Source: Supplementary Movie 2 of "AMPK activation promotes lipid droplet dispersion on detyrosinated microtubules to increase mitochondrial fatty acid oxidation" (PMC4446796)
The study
The authors load cultured cells, mainly Vero fibroblasts, with oleic acid so that they store fat in lipid droplets. They then remove the fatty acid, with or without glucose ("unloading"), and examine where the droplets are, how they behave and how their fatty acids are used.

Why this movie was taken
To view droplets and microtubules together in live cells during unloading. Cells (Vero, the paper's default line) were transfected with alpha-tubulin-GFP (green, microtubules plus unassembled tubulin), given oleic acid for 24 h, then kept for 16 h in medium without glucose, according to the methods. Nile red marks lipid droplets (red to orange). Images were taken every 0.5 s for 1 min; the printed clock runs from 0 to 59 sec. There is a wide left panel and a narrower, more magnified right panel; whether the right panel is a region of the left one or another cell is not stated. No scale is given.

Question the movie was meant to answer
Over one minute, do the lipid droplets change position, and how do their positions and any paths relate to the labelled microtubules?

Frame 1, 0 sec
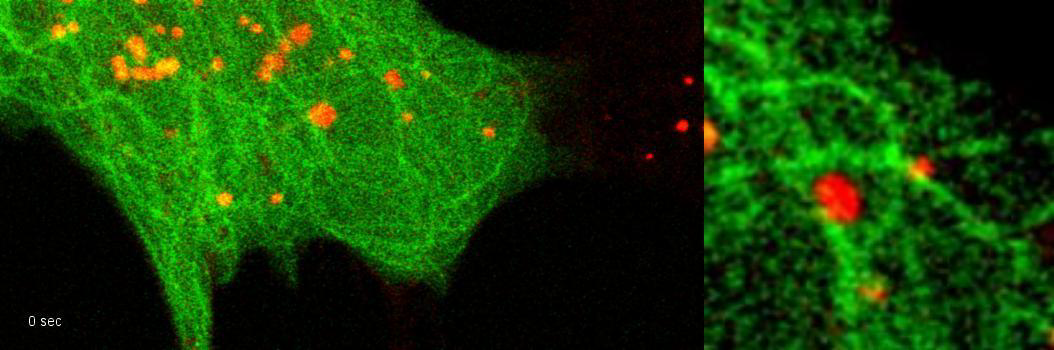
This fibroblast is living on stored fat: fed oleic acid for a day, it packed the excess into lipid droplets, and after 16 h without glucose it probably depends heavily on burning those fatty acids in its mitochondria, which are unlabelled here. Each droplet is a core of neutral lipid, mostly triacylglycerol, under a phospholipid monolayer carrying proteins such as lipases, which release fatty acids. Getting that fuel to mitochondria partly depends on where droplets sit. In other cells, kinesin and dynein carry droplets along microtubules, though droplets can also be tethered or simply jostle in the cytoplasm. A minute of imaging should separate directed runs from confinement.

At this moment, the tubulin-GFP cell keeps an extensive microtubule network, with filaments curving along its margin and bundling into a narrow process, over a haze that includes unassembled tubulin. Its fat is not exhausted: Nile red marks droplets of varied size, some clustered, others scattered singly toward the periphery. A neighbour with little or no tubulin-GFP holds droplets too. In the magnified cell, a large droplet lies beside a tubulin-rich tract and a small one overlaps a filament. At this resolution, overlap shows proximity, not attachment, and a single frame cannot reveal transport.

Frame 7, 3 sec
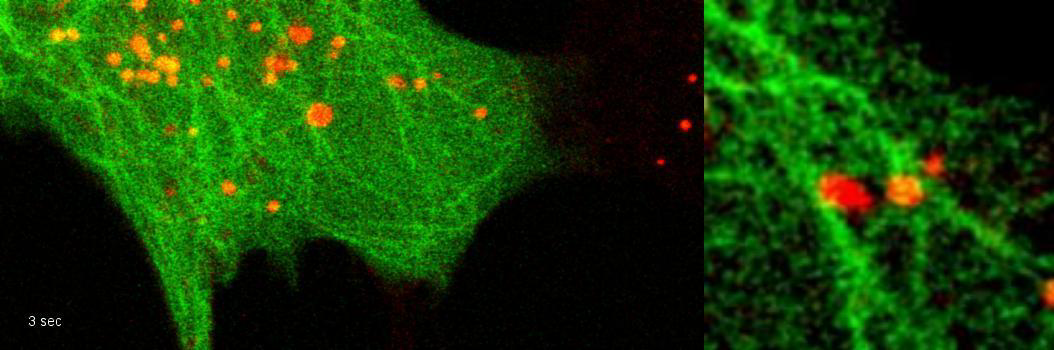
The fat stores are moving in different ways: one small droplet makes a directed run while most others hold position or jostle. The two panels show the same droplets in matching arrangement, so my "magnified cell" is almost certainly an enlarged region of the tubulin-GFP cell.

There, the small droplet that began below the large one advances in nearly every frame without a clear reversal, covering roughly two of the large droplet's diameters in 3 s. It ends between the large droplet and the one overlapping the filament. Such persistence suggests a motor, probably kinesin or dynein, rather than diffusion. A faint tubulin strand lies along part of its path, but track use is not proven, nor can filament polarity be read.

The large droplet stays beside its tubulin tract, only changing outline, as if tethered or hemmed in. Near the ragged margin, another droplet shifts back and forth, consistent with confinement. Nothing here shows fusion or lipid transfer.

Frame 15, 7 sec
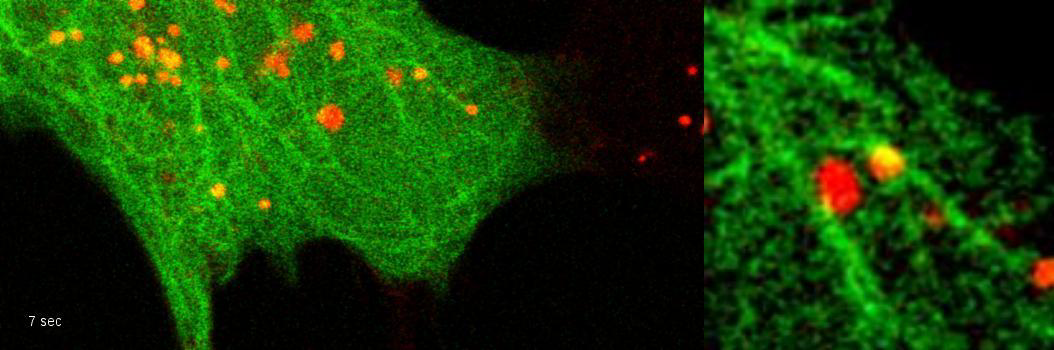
The droplet that made the directed run slips back a little and then travels on, so its run is interrupted rather than reversed. From 3 s it drifts slightly outward beside the tubulin strand, losing only about a third of a large-droplet diameter by 5.5 s. Over the next 1.5 s it covers about one large-droplet diameter, still moving away from its starting place but veering inward, and ends at a tubulin-rich spot at the strand's inner end, where its signal overlaps tubulin strongly. Motors that let go and re-engage could explain the interruption: in COS1 cells, droplets depend on both kinesin-1 and dynein for their movement (PMC4976208). A bending filament or cytoplasmic flow could also shift it, and overlap still does not prove attachment.

The large droplet hardly moves through all this, though its outline turns, which supports the idea that it is tethered or hemmed in. The faint small droplet shifts to the other side of the strand, so it is not firmly fixed there. Deeper in the cell, a bigger droplet creeps by about half its diameter. In the neighbour, one droplet begins a short, steady displacement after 5 s, but its tracks are unlabelled.

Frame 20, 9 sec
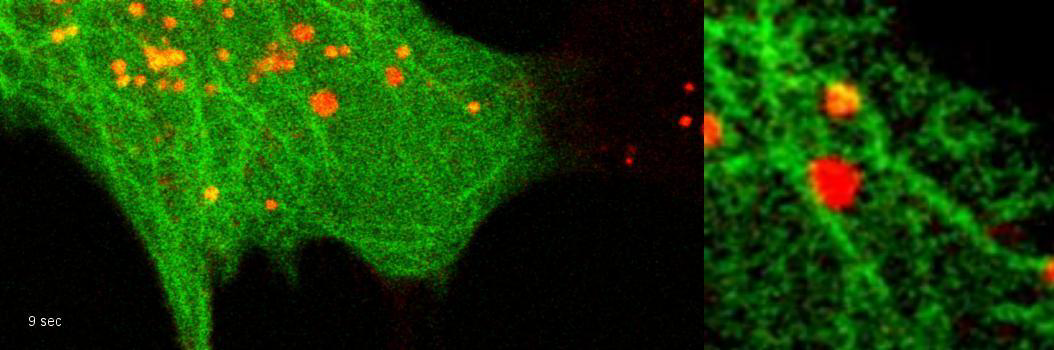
The travelling droplet pauses, then sets off again, so its movement is stop-and-go. For about a second it sits almost still at the inner end of the tubulin strand. Over the next 1.5 s it moves with no clear reversal by about one and a half large-droplet diameters, roughly extending the strand's line away from the cell's outer lobe. Its overlap with tubulin weakens as it leaves the tubulin-rich spot. Motors that disengage and re-engage, or a switch of tracks where filaments meet, could produce this pattern; any track ahead is too faint to confirm.

The large droplet again holds beside its tract through a complete pass by its neighbour, so local flow sweeping both along is less likely, though tethering or bulk could hold it.

Deeper in the cell, the bigger droplet turns back from its outward creep and shifts by more than half its diameter, so size alone does not immobilise it. Two small droplets become separately visible, and a cluster tightens. That is rearrangement; neither fission nor fusion is shown. The neighbour's droplet continues its displacement, then slows.

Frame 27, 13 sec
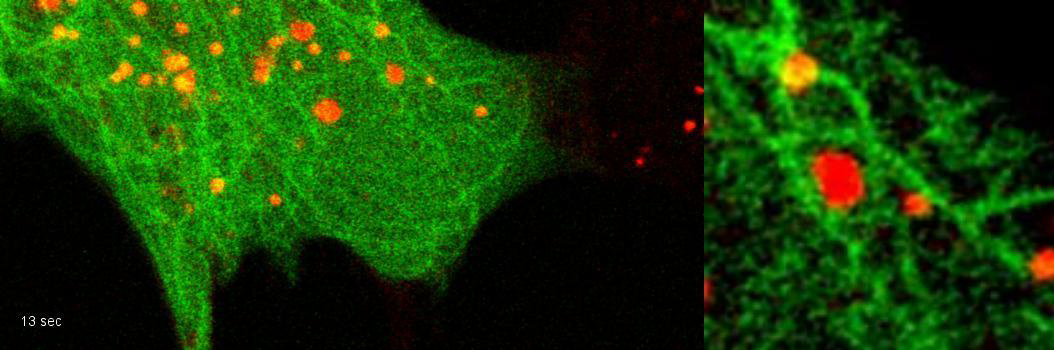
The travelling droplet keeps going, now bending its course along a curved microtubule or bundle, the best evidence so far for track-guided movement. It continues until about 11 s, nearly stalls, then moves sideways to end beside a tubulin-rich tract. In all it ends about one large-droplet diameter from where it was, slower overall than its last run. Behind it, the strand that was too faint to follow now shows as an arc, and the droplet's path keeps close to its inner edge. Motors stepping along this filament would explain the route, though the filament may be shifting with its cargo.

The large droplet again stays put. The small droplet that had crossed the strand, lost from view near 9 s, shows brightly again at about 10.5 s in almost the same place, then barely moves. It probably left focus and returned; no budding or new droplet formation is needed to explain it.

Deeper in the cell, one member of a close pair moves away while its partner hardly shifts, and the clusters loosen. That suggests these droplets were neighbours, not fused, and move independently.

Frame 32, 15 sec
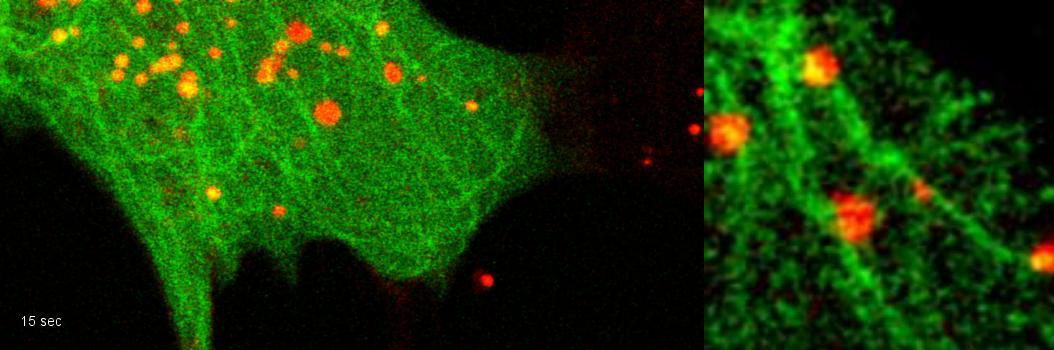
The travelling droplet has stopped its run and now jitters beside the tubulin-rich tract, shifting less than one large-droplet diameter overall. Its tubulin overlap weakens in the last second, so any hold there is loose, and a motor-driven pause and passive confinement remain equally possible. Meanwhile the curved filament it seemed to follow straightens behind it, and a side branch fades. Microtubules can be bent by motors and cytoplasmic forces, so the track is itself mobile, which weakens my use of its curve as evidence for guidance. By 15 s the straighter strand passes through the small droplet and ends near the one by the margin.

The large droplet holds until the final half-second, then jumps by most of its own diameter, roughly parallel to the tubulin tract beside it. The wider view runs one frame behind the enlarged one, so it cannot yet confirm the jump, and a single step cannot separate a motor pull from a released tether.

Deeper in the cell, an overlapping pair separates, again suggesting contact without fusion. A Nile red particle appears outside the labelled cell, probably drifting into focus.

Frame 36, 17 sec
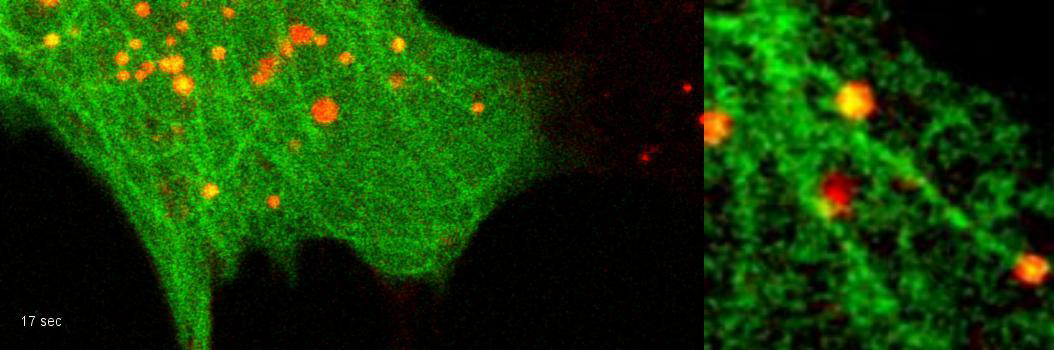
The travelling droplet leaves its pause and turns back, the first clear reversal of its route. It steps about one diameter back down the strand it came along, nearly all within half a second, then shifts only slightly sideways with strong tubulin overlap. Such a brief burst fits motors re-engaging on the strand, although a recoiling filament could also pull it.

The large droplet is not permanently anchored: the wider view, half a second behind, now shows the same jump. It then returns most of the way in about 1 s, while the traveller moves roughly the opposite way, so no common drift explains both. Elastic recoil of a tether or a short motor pull would fit.

The small droplet flickers but stays along the strand. Deeper in the cell, two neighbouring droplets move apart abruptly, then hold. The outside particle reaches the labelled cell's edge and vanishes, which does not show uptake.

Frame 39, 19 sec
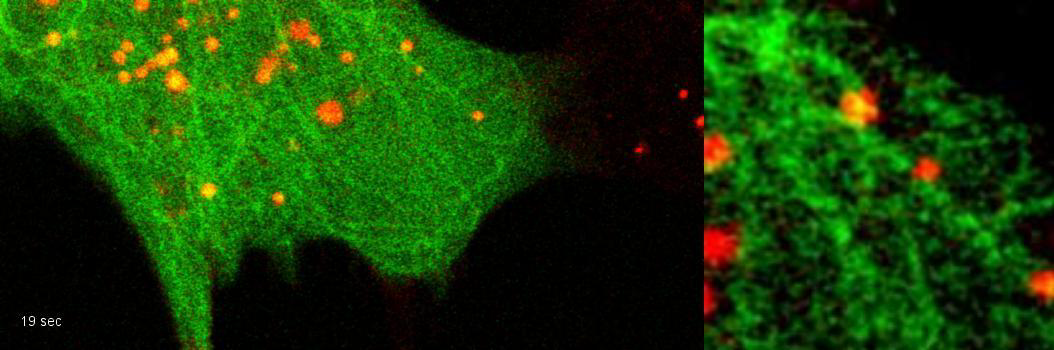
The large droplet breaks away from its long-held position and makes a directed run inward, the clearest transport by this droplet so far. Over about 1.5 s it covers roughly three of its own diameters without reversing and slows near the end, approaching the biggest droplet deeper in the cell. Nile red dims and smears midway, then brightens, so I am probably following one droplet that briefly left focus. The wider view shows the same departure, one frame later. Motor pulling, perhaps by dynein, fits this better than the tether recoil I suggested. However, the droplet moves across and away from the visible tubulin tract, so any track it used is unresolved.

The traveller only jitters at its strand, so bulk flow is not sweeping both along. The small droplet on the same strand brightens, probably coming into focus, and in the last half-second steps outward by about its own diameter. Neighbouring droplets therefore start and stop independently.

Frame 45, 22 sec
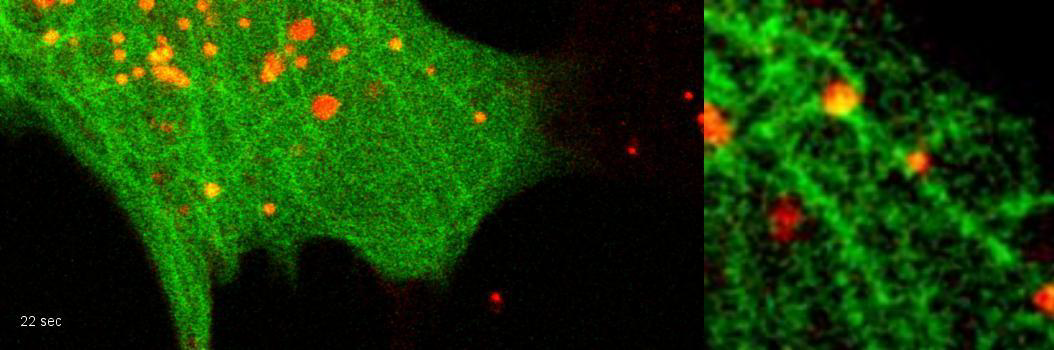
The large droplet reverses after its inward run, so this droplet is also bidirectional. From its closest approach to the biggest droplet, it springs outward by a little over one of its own diameters within half a second, then holds. Opposing motors or recoil of a stretched tether could each explain this. Whether the two droplets touched is unclear, but they separate without visible fusion, and nothing here shows lipid exchange. Nile red then dims in the large droplet, more likely because it leaves focus than because lipolysis has emptied it within a second.

A straight microtubule or bundle becomes clearer beside the resting droplet. The droplet came to it from the side rather than along it, so the filament may restrain the droplet but is not shown to have carried it.

The traveller waits, then moves inward by just under its own diameter over about 1.5 s and slips partly back. The small droplet on its strand only jitters. Their different timing again argues against one common flow.

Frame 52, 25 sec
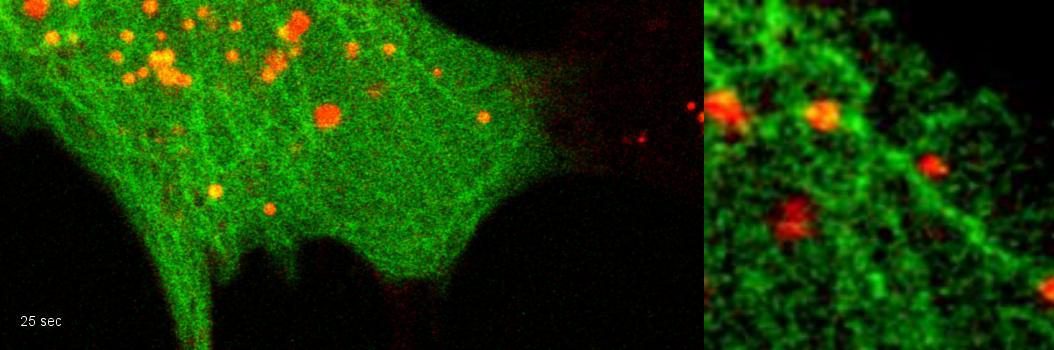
The droplets mostly pause now, and the activity passes to a small group just inward of the traveller. What looked like one medium-sized droplet there resolves by about 24 s into at least two, while the biggest droplet, farther in, stays single. Over the next second the group closes up, one member moving nearly a droplet diameter toward the traveller. They look like one rounded body, then elongated again half a second later, so this is contact without demonstrated fusion.

The traveller creeps inward by a little over half its diameter, then stalls, slow enough for a weak motor pull or cytoplasmic drift. A straight microtubule or bundle now runs clearly from near it toward the margin droplet. The small droplet jitters beside this line, with a slight outward shift; having a track close by does not guarantee a run.

The large droplet stays put and dim, even as the filament beside it fades from view. That weakens my suggestion that this filament restrains it, although the filament may only have left focus.

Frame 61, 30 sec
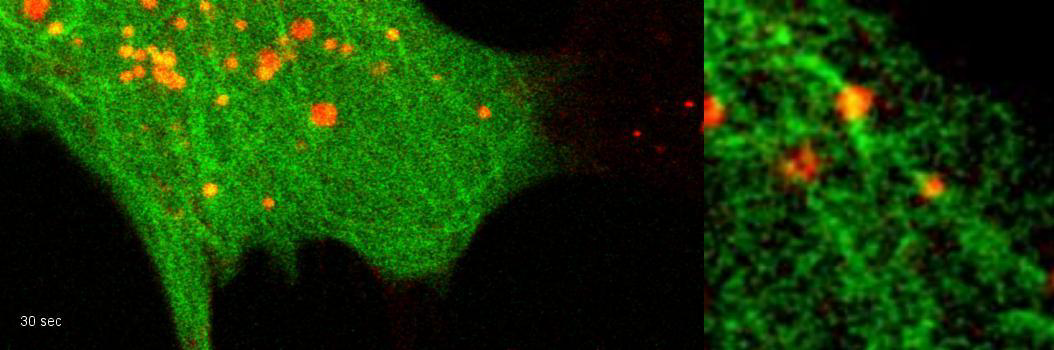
The traveller runs out along the straight microtubule or bundle and back again, its clearest track-aligned excursion so far. After holding until about 26 s, it moves outward by nearly two of its own diameters within a second, keeping within about half a diameter of the filament's line. It pauses, then backtracks by about two diameters by 29 s, ending beside a tubulin arc, and overlaps it half a second later. The filament hardly shifts sideways meanwhile, which favours motors changing direction on a track, though lengthwise sliding of the filament could contribute. The later step onto the arc fits track switching, but the arc itself shifts.

The small droplet behaves differently: it crosses the same filament from one side to the other by nearly two of its own diameters, makes little progress along it, and returns as the traveller retreats. The two nearly meet at 27 s and part without fusing. A loose tether would fit, and two-way traffic on one track is not shown.

The large droplet holds until about 28.5 s, then moves about 1.3 diameters toward the traveller's side within a second. Its Nile red partly recovers, supporting focus loss rather than fat depletion. Some of this motion parallels the traveller's, so a local cytoskeletal shift remains possible.

The rounded inner group resolves again into two droplets, confirming contact without fusion.

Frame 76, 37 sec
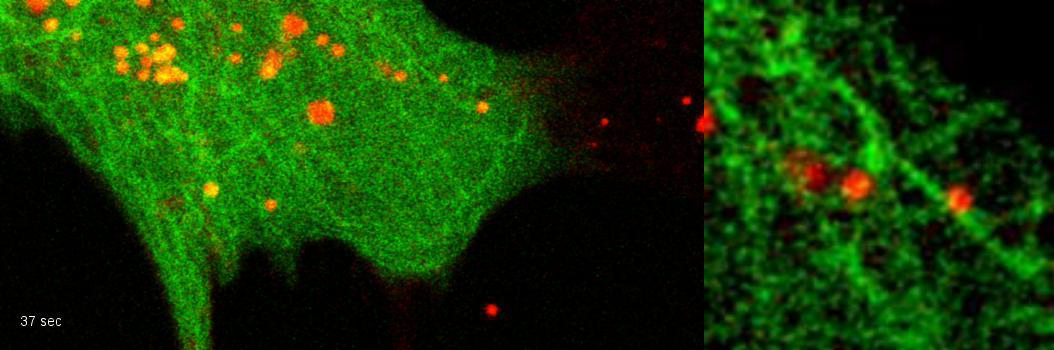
The traveller and the large droplet come together, each moving to meet the other, then part. Between about 30 and 31.5 s the large droplet shifts outward by roughly one of its own diameters. The traveller first edges along its tubulin arc; then, by about 32.5 s, it moves one and a half of its own diameters toward the large droplet, ending past the filament's bend. A motor run followed by detachment is plausible for the traveller, but that last step has no resolved track, and neither does the large droplet's approach. For 4 to 5 s the two touch or overlap, pivoting around each other, and by 37 s a gap reopens as the large droplet slips back. Prolonged contact therefore still does not mean fusion, though lipid exchange cannot be tested here.

The small droplet fades by 32 s, reappears by 34 s, and shifts outward along the straight microtubule or bundle, ending about one diameter beyond its starting point. Slow, interrupted transport fits, as does jitter on a moving filament; its dimming and recovery suggest focus changes.

Elsewhere, an even larger droplet barely shifts, so cell-wide drift cannot explain these movements.

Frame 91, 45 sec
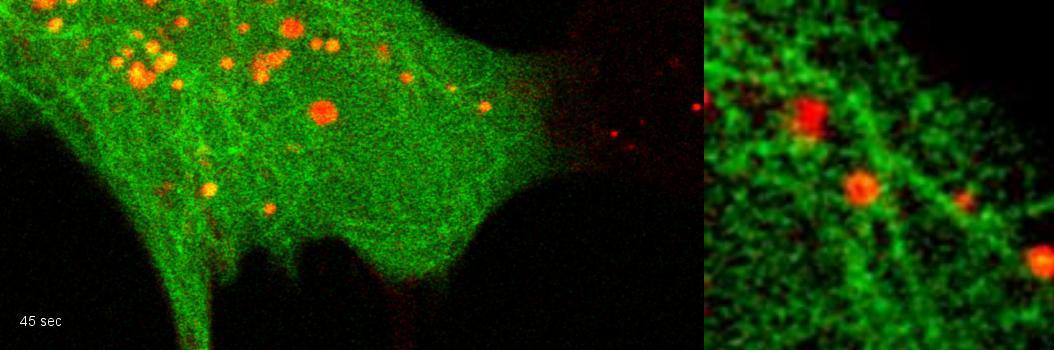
The large droplet separates widely from the traveller, so their long contact ends without fusion. It holds close by until about 40 s, then shifts by nearly one diameter within about a second while almost fading from view. Creeping further in the same sideways direction, it ends about one and a half diameters from where it began, as Nile red recovers. A short motor pull or a released tether could do this. No resolved filament follows its path, and through the fading I can only say it is probably the same droplet; recovery again favours refocusing over fat depletion.

The traveller stays within about half its diameter of its starting place. Its tubulin overlap strengthens near 40 to 41 s, then weakens, yet no run follows, so proximity to a microtubule does not ensure transport. The small droplet likewise jitters along its filament, beside which the margin droplet also sits. These droplets may be held loosely by the filament, with motors idle or balanced.

Deeper in the cell, clustered droplets rearrange, while the largest scarcely moves.

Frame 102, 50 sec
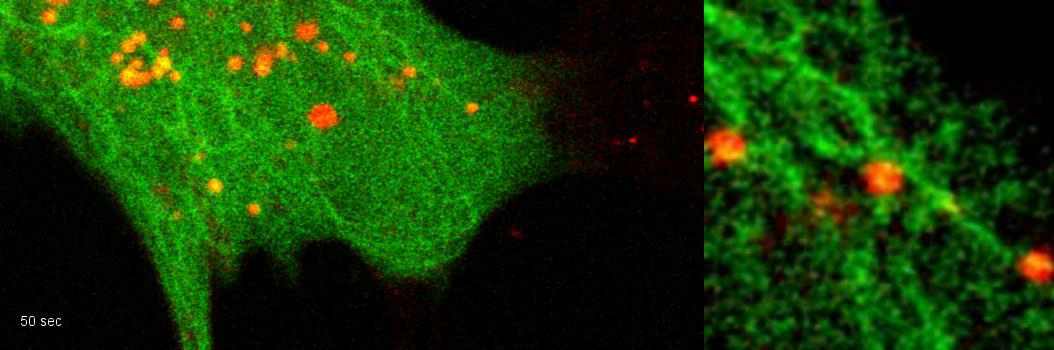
The large droplet returns to the traveller, slides past it and parts on the opposite side. After holding to about 46 s, it moves nearly two of its own diameters in 2 s, dimming as it meets the traveller, which edges briefly the opposite way. By 50 s a gap reopens and its Nile red is almost gone. It probably passed above or below the traveller and left focus. The traveller does not clearly enlarge, so fusion is unlikely, though lipid exchange is untestable.

The traveller overlaps the curved microtubule or bundle strongly, then creeps outward, closing on the small droplet by under one diameter. By 50 s traveller, small droplet and margin droplet lie along one line of tubulin. Shared track use fits, but the filament may be carrying them.

Deeper in the cell, one droplet leaves its neighbour after about 47.5 s and moves steadily outward by roughly 1.5 diameters, while the neighbour shifts little. Motor pulling explains such selective movement better than bulk flow.

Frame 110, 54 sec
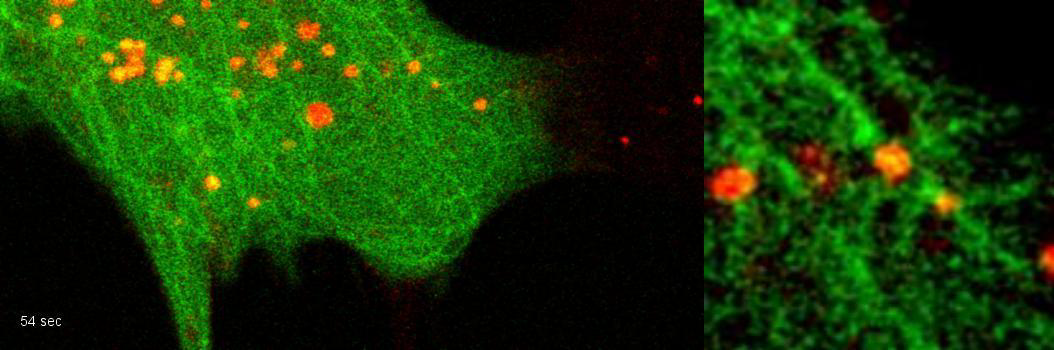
The traveller slides back toward the end of its curved microtubule or bundle while the droplets around it go their own ways. It dips slightly away until about 52 s, then moves about three-quarters of a diameter, mostly between 53 and 54 s, and meets the filament's bright end. That end barely shifts meanwhile, so this step looks more like the droplet moving relative to the filament than being carried by it, though attachment is unproven. The small droplet stays put as its Nile red brightens, and the margin droplet edges outward by about half a diameter.

The large droplet, if I still have the right one, moves about one diameter sideways, mainly between 52 and 53.5 s, then slips partly back. Its Nile red partly returns near 53 s, then weakens, again supporting focus changes over fat depletion. The next droplet inward creeps about one diameter the opposite way, which argues against one shared flow. Neither follows a resolved track.

Deeper in the cell, a cluster regroups into two tighter groups, while the largest droplet hardly moves.

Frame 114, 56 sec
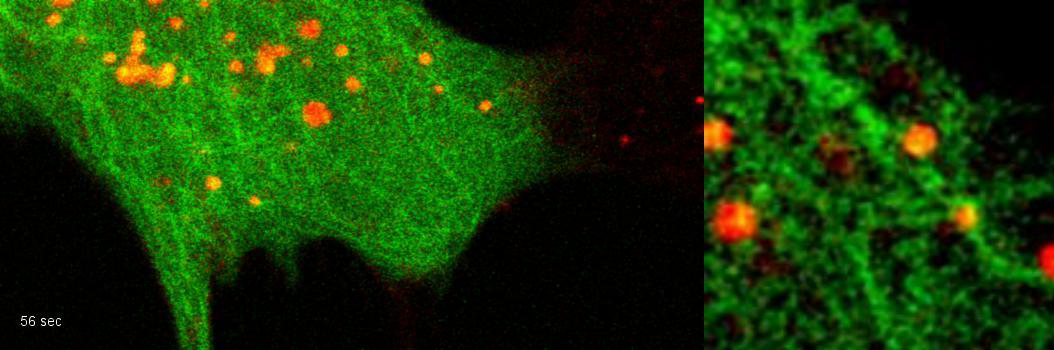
The traveller leaves its filament's bright end about a second after meeting it, so that contact is brief. It holds until about 54.5 s, then shifts sideways toward the margin by about one diameter, mostly within half a second. It ends beside the line of tubulin rather than on it, with weaker overlap. Detachment, or a pull from an unresolved filament, fits. The dim large droplet drifts the same way by about a third of its diameter, so a small local cytoskeletal shift may contribute.

The small droplet wavers until about 55 s, then moves outward. It ends almost one diameter ahead, overlapping a filament that leads to the margin droplet, as expected for a short track-based step. Meanwhile the next droplet inward moves about one diameter in two steps, roughly perpendicular to a neighbour that advances outward into the enlarged view. Cell-wide flow cannot explain these diverging paths.

Deeper in the cell, the two tight groups touch again, without demonstrated fusion, while the largest droplet hardly moves.

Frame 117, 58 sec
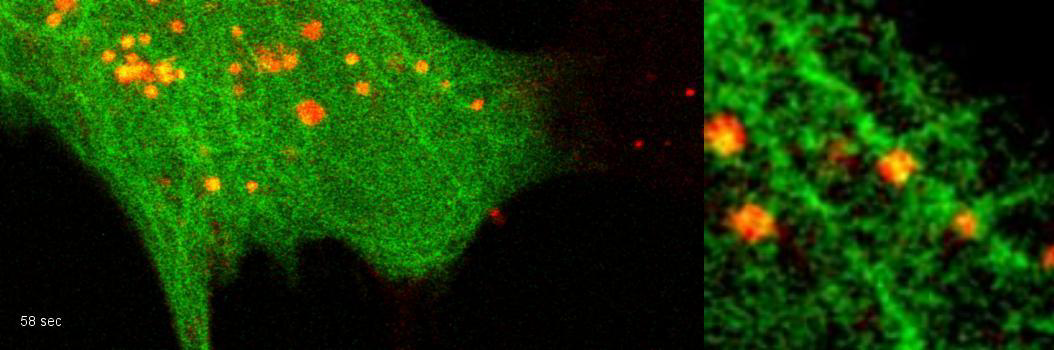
The traveller springs back to its filament, so its sideways excursion was probably not a lasting detachment. It edges slightly farther away at first, then moves almost one diameter back within half a second, creeps on, and ends against the bright end of the microtubule or bundle. That end barely shifts, so the droplet moves relative to it. The path crosses the filament's direction rather than following it, so recoil of a loose tether or a pull from an unseen filament fits better than stepping along this track.

The small droplet only jitters on its tubulin line, while the next droplet inward advances outward by about half its diameter and pauses. A strand becomes clearer beside it, without overlap, so track use remains unproven.

Deeper in the cell, the touching groups loosen: a stacked pair spreads apart and a small droplet becomes distinct at the cluster's edge. These droplets were probably clustered rather than fused, though one may have come into focus. The largest droplet again barely moves.

